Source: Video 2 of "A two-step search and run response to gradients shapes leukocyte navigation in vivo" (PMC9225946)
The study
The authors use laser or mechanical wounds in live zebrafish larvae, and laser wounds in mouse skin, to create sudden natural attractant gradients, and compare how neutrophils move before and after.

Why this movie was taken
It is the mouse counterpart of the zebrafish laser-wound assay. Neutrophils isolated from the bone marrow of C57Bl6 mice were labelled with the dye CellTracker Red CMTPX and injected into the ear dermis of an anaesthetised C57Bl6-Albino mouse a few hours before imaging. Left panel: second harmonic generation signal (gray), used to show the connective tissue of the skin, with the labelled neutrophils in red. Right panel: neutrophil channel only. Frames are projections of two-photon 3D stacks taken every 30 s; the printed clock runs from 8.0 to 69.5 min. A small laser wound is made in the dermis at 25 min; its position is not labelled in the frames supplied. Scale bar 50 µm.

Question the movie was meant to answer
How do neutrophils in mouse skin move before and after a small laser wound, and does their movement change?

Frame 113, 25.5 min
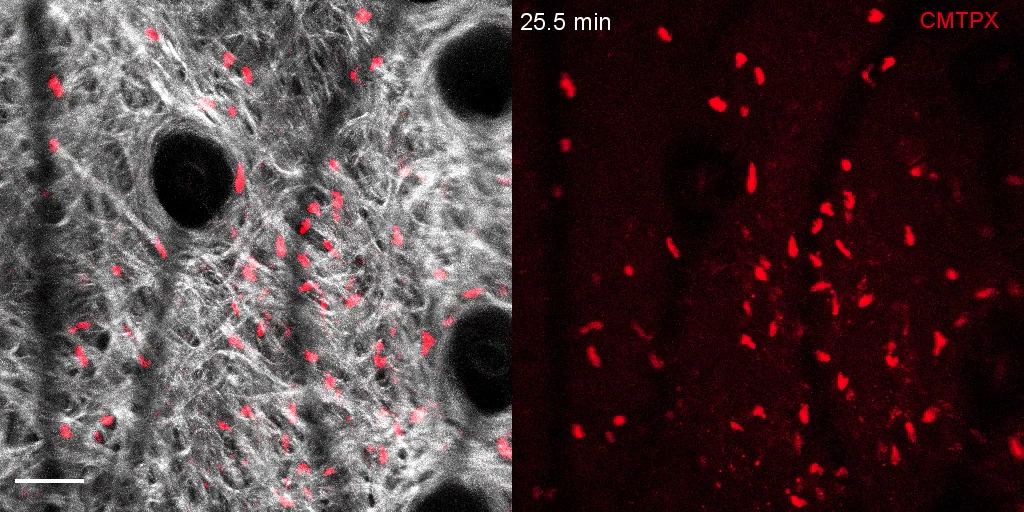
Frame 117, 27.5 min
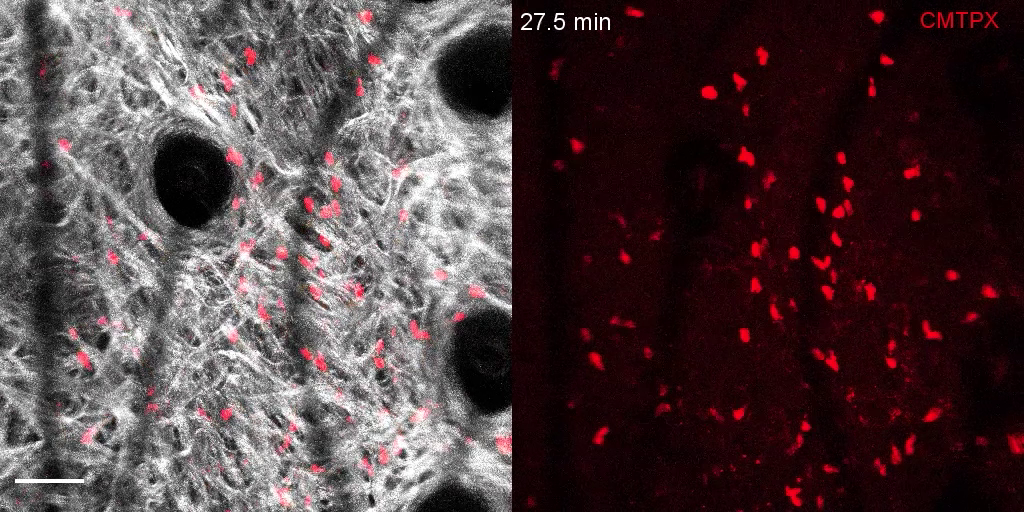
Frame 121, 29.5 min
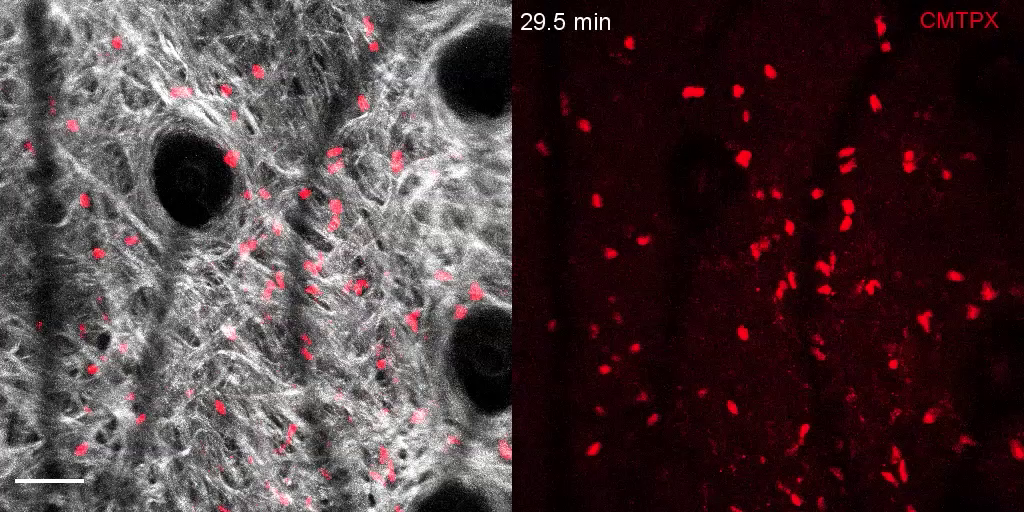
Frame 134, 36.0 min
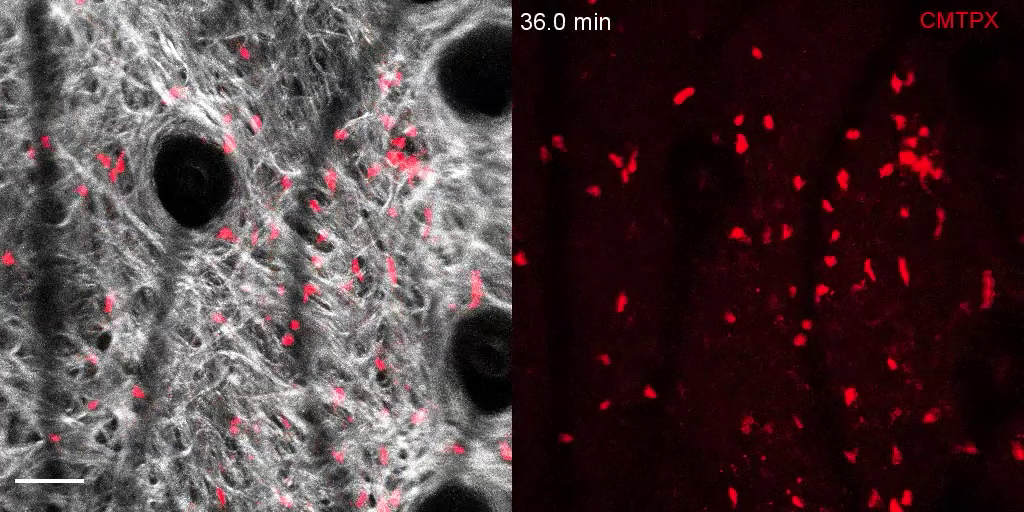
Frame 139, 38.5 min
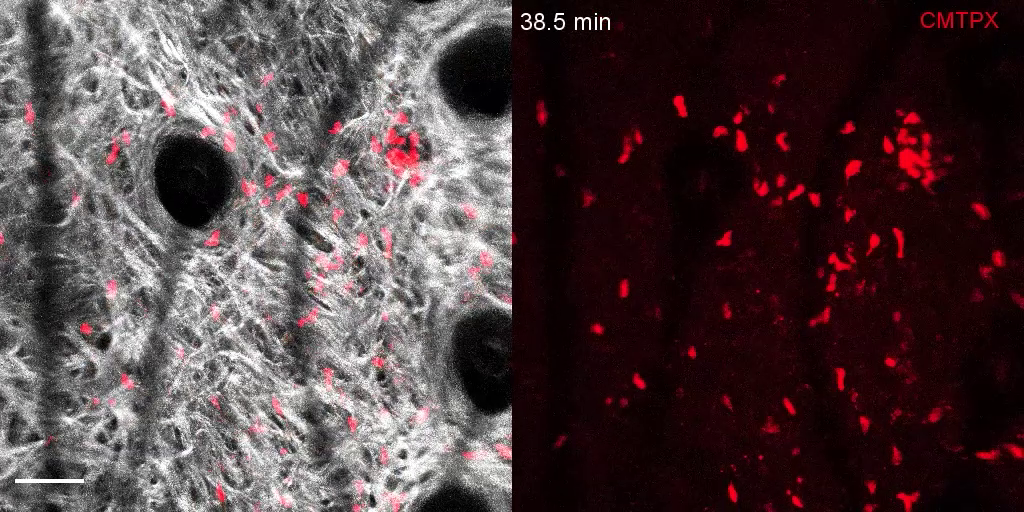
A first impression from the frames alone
Two-phase response: cells reorient slowly for several minutes, then switch to sustained runs. Seen: after wounding, nearby neutrophils mostly reshape or make short inward steps until about 29.5-31 min (near 5 µm/min by the notes). Longer aimed runs follow, a cluster appears at about 33-36 min, and pace reaches 8-9 µm/min without exceeding pre-wound bursts. One cell to the lower right stayed still until about 30 min and then ran almost straight in. Established: chemoattractant receptors can bias protrusion direction and also change how fast and persistently a cell moves. Inference: steering and running may be separable steps. A gradient would first reorganise actin at the front while the cell samples it, and sustained motility would start only once polarity is stable. A slowly arriving cue, or an LTB4 relay starting once the first cells gather, could give the same delay.

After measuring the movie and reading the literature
Mouse neutrophils aim first, most move later
In one film of a tiny laser wound in mouse skin, the few nearby neutrophils that were moving began to head for the wound about four minutes after injury and most others joined about four minutes later, but following the same cells over time did not show each cell first turning and then speeding up.

The test that the reader's idea most needs came out against it. If cells first reorient and later switch to running, the same cell should become better aimed, then faster. Among near-wound cells followed from 25-29 to 29-33 min, 11 of 19 became better aimed, no more than chance. Aligned to the first inward turn, 8 of 17 were faster 1.5-4 min later than at the turn. Slow steps leaned inward equally before and after 29 min (10 of 14 and 11 of 15 tracks). A brief search phase could be missed at 30 s sampling in projections, so this is absence of support rather than disproof.

What is seen is a delayed population response. Between 50 and 110 µm from the wound, tracks with moving steps were aimed inward in 8 of 13 cases at 25-29 min and in 12 of 12 at 29-33 min. Few cells were moving most of the time then: 5 of 19. By 36-40 min it was 21 of 27. None of 64 overlapping pseudo-wound centres reproduced either change, and 12 of 12 tracker settings gave the same direction. The later rise is mainly more movers (0.31 to 0.69 of steps), with a smaller gain in pace (6.8 to 9.3 µm/min). The 4-5.5 min lag is soft: most bootstrap intervals include zero, and at 85-125 µm the two mostly changed together.

The best reading is scouts followed by wider recruitment. Neutrophil area at the core was already fourfold by 30.5 min, and 11 of 14 persistent near cells then sped up (p=0.057; far cells 17 of 32). Outward spread was not established (2.5 min, interval -0.5 to 5.0). LTB4 relay is an inference with no test here, and newly entering cells may add to the rise. The still lower-right cell did elongate toward the wound before running, but it is one cell.

The before/after comparison is weak because the stack changes abruptly at the wound frame. The slow ramp did not repeat in the one zebrafish movie measured, where aim is strong by 1.3-3 min.

Search-and-run is the source paper's headline, plotted per cell in zebrafish (Figs 3, S2) and drawn in Fig 6. Its only mouse figure, S1, pools time. Pioneers followed by a second wave are described for this same mouse assay, and a radial-speed wave peaking near 15 min is said to match mouse laser wounds. What remains is a soft timing split in one mouse, of low interest until repeated.

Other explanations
1. Per-cell steering then running (reader; the paper's model for fish), about 0.2 as cause of this several-minute lag. For: pooled aim precedes movers; 1 cell elongates toward the wound 1-1.5 min before running. Against: same-cell aim 11 of 19, later acceleration after the turn 8 of 17, slow steps unchanged 10 of 14 to 11 of 15; mean prior displacement before seven near run onsets weakly inward, cosine 0.25. Low power and 30 s sampling mean a search phase of 1-2 min could be missed.
2. Slow arrival of one cue, about 0.1. For: later changepoint farther out, though not significant. Against: established diffusion rates bring a small molecule across 100 µm in about a minute or less, unless release or threshold is slow; aim and movers should then shift together, as in fact they mostly do at 85-125 µm.
3. Change in which cells are sampled (entry of new cells, depth, crowding), about 0.1. For: 27 tracks at 36-40 min vs 16-19 earlier; 2D projection. Against: 11 of 14 persistent cells also sped up (p=0.057).
4. Imaging artefact for the whole pattern, about 0.05. For: stack change at the wound and motility already falling before it, 5.75 to 3.4 µm/min. Against: post-wound drift 3-4 px at most, 12 of 12 tracker settings agree, 0 of 64 pseudo-wounds reproduce it.

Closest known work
Nearest for this assay: PMC10777075 (Glaser 2023, passages opened): mouse ear dermis laser wound; pioneers switch from exploratory to chemotactic movement, then signal a second wave. Same: sequence and tissue. Differs: passages read give no separate timing of aim and share of cells moving. Nearest for the idea: PMC9225946 (source, opened): two stages per cell, measured in fish; mouse not time-resolved. PMC7372224 (Poplimont 2020, passages opened): inward-speed wave peaks at 15 min in fish laser wounds, stated comparable with mouse in Lammermann 2013; here inward speed is highest in the bins 10-15 min after wounding, so the ramp is expected. PMC8298094 (Isles 2021, passages opened): summarises scouting, amplification and stabilisation phases from Ng 2011 and Lammermann 2013. Lammermann 2013 was unavailable (PMC3879961 tried) and Ng 2011 not found. Left as new: only the timing split of about 4-5 min between aim and movers in one mouse, statistically soft.

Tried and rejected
Slow reorientation by slow-step bias: suggested by pooled steps, lost when counted per track. Same-cell aim improvement: not found, 11 of 19. Acceleration after the turn: not found, 8 of 17; an earlier looser version with 21 cells rose from about 4 to 7 µm/min through the turn. Persistence switch: none. Outward spread of recruitment: interval includes zero. Run onsets: only seven near cells. Pre-wound turn-aligned control: only 5 events. First tracker gave short tracks, replaced in a check. Automatic track of the lower-right cell ended early; region-following is usable to about 34 min. V4 discarded.

